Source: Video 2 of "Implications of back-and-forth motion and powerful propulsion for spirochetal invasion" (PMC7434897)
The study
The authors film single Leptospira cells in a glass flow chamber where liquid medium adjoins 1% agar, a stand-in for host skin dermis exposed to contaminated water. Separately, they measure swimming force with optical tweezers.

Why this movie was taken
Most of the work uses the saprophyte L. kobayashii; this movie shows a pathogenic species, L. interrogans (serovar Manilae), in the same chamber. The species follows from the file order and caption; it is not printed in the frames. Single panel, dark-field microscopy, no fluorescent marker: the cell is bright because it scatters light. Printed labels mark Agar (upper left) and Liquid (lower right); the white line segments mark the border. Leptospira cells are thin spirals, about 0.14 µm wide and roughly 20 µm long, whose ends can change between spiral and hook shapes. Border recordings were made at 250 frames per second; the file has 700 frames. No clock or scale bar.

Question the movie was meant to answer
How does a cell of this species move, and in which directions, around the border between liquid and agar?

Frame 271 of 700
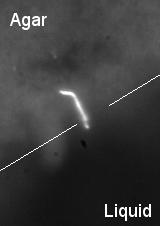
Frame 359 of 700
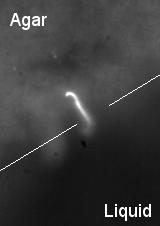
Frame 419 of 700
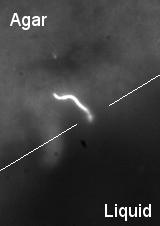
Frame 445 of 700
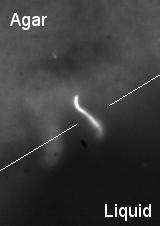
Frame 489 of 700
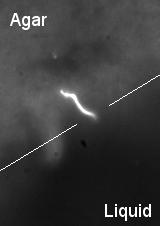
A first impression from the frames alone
The cell bends at the same place and takes nearly the same course on separate entries. Seen in the frames: at 200-320, and again at 479-539 after a withdrawal, the bend sits at nearly the same place, the front leaves it in a similar direction, and the tip halts close to the same point. At 399-419 the bend is also close by. Different body lengths lie beyond it while it stays put. An obstacle explains a fixed bend, but a repeated exit direction and stopping point suggest a channel, perhaps one the cell opened on first entry. This is inference, because the mesh is not visible.

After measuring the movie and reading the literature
One fixed gate, several paths into the gel
At the gel edge one spiral bacterium slides back and forth through a single fixed point without ever leaving it, and beyond that point its front takes different courses, so the movie shows a fixed gate but not one reused tunnel.

When this Leptospira interrogans cell pushes into agar, its body passes one fixed point and bends just beyond it. In 177 of 177 traced frames from 197 to 549 the centreline lies within 1 px of that point. The front part of this stretch is nearly motionless, so I repeated the test on the 59 frames in which the cell slides; 90% are within 0.56 px. In liquid the best such point gives 1.7-2.8 px. The bend shifts along the body with insertion depth (slope 0.88), so it belongs to the place and not to the cell.

The claim of repeated entries along the same course fails its tests. First, the cell never comes out: in 0 of 4 withdrawals does the tip pass back through the fixed point. Second, the courses differ. Sixteen pixels beyond the point, bout means run from 139 to 160 degrees, with a spread between bouts of 8.1 degrees against 1.8 within. Correcting for rotation of the body behind does not shrink the spread (8.0). The two bouts the reader compared are close, but the one between them is not. Third, the tip later goes further. Fourth, a tunnel should ease re-entry, as reported in mucus; of four later advances one was clearly faster than the first and two were slower.

The front also stops rolling: in liquid its bend changes side in 0.68 of successive frames, in the bouts from 197 to 551 in none. This is not permanent, since it partly returns after frame 555, and a still front with a swinging rear is clear only in 197-325. Confinement is therefore well supported but its cause is not seen. A pore, an obstacle edge or a sliding grip on a surface would look alike, and the gel shows nothing at that spot.

A fixed point appears in 3 of 3 border movies, one cell of each species. Video 1 also shows more than one exit: about 350 and 310 degrees early, six of six at 290-312, then three of three at 261. The course in Video 3 was not traced.

The paper reports the reversals and proposes a search for easier routes, but measures ends and centroid only. Pore trapping and flagella trying neighbouring pores are known. What remains is a modest new case: a fixed gate in three cells, with differing courses beyond it in the two cells traced.

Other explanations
(a) One channel opened on first entry and reused (first reader): about 7% for this cell. Tests: same course, came out against (between-bout SD 8.1 deg, within 1.8; unchanged after removing body rotation). Full exit and re-entry: 0 of 4, so cannot be tested properly here. Faster re-entry, as in mucus tunnels: first advance 1.24 px per distinct frame; later 1.55, 1.28, 0.99, 0.76, so 1 of 4 clearly faster and 2 of 4 slower. For it: 197-325 and 467-551 are close, and Video 1 keeps one exit for six excursions. A wide or branched slit, or a shifting gel, could still rescue it. Needed and not possible here: labelled gel or beads, and a second cell at the same site.
(b) The cell's own hook or spiral end: about 8% for the fixed bend. Bend size is similar to that in liquid (21 against 26-31 deg), but liquid bends alternate and travel with the body. Own curvature may still help set exit angle; not separated.
(c) Local adhesion to glass or agar that lets the body slide: about 8%. Fixed attachment of one body site is excluded by the sliding; a sliding grip is not.
(d) Drift, tracing or repeated frames: about 2%.

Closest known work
PMC7434897 (source, opened): same cell, reversals and route-search idea; nothing spatial about the bend. Nearest for the channel idea: PMC6609767 (passages opened): bacteria in mucus make tunnels lasting seconds and swim back 20-30% faster on the same track; here courses differ and re-entry is not consistently faster. Nearest for several exits from one place: PMC13188907 (passages opened): P. aeruginosa in agar, flagella swing between neighbouring pore openings while the body is confined; here it is the front of the cell body. PMC6502825 (passages opened): E. coli trapped in tight spots, reorients until it escapes. PMC2408724 (passages opened): Borrelia goes back and forth in skin, reverses more near obstacles. PMC7921401 (passages opened): Borrelia must squeeze through gel pores; attributes wriggling and lunging to binding. Harman 2012 could not be opened. PMC12205082 seen in search only. Left as new: only the measurement that a Leptospira cell slides through one fixed point at the gel edge (3 cells) with differing courses beyond it (2 cells).

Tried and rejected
Came out against a reading: course reuse, faster re-entry, rigid rotation of bend with body as the reason for differing courses, lasting preference for one exit in Video 1. Method failures: first trace lost the resting cell through temporal background subtraction, replaced; short-chord curvature jumped between two maxima, replaced by longer chords and a fixed-point search. Agar texture showed no visible pore. A Video 3 skeleton trace has whole-pixel precision, so its near-zero values in a check are not used; a mask test replaced it. Four searches found no closer result.

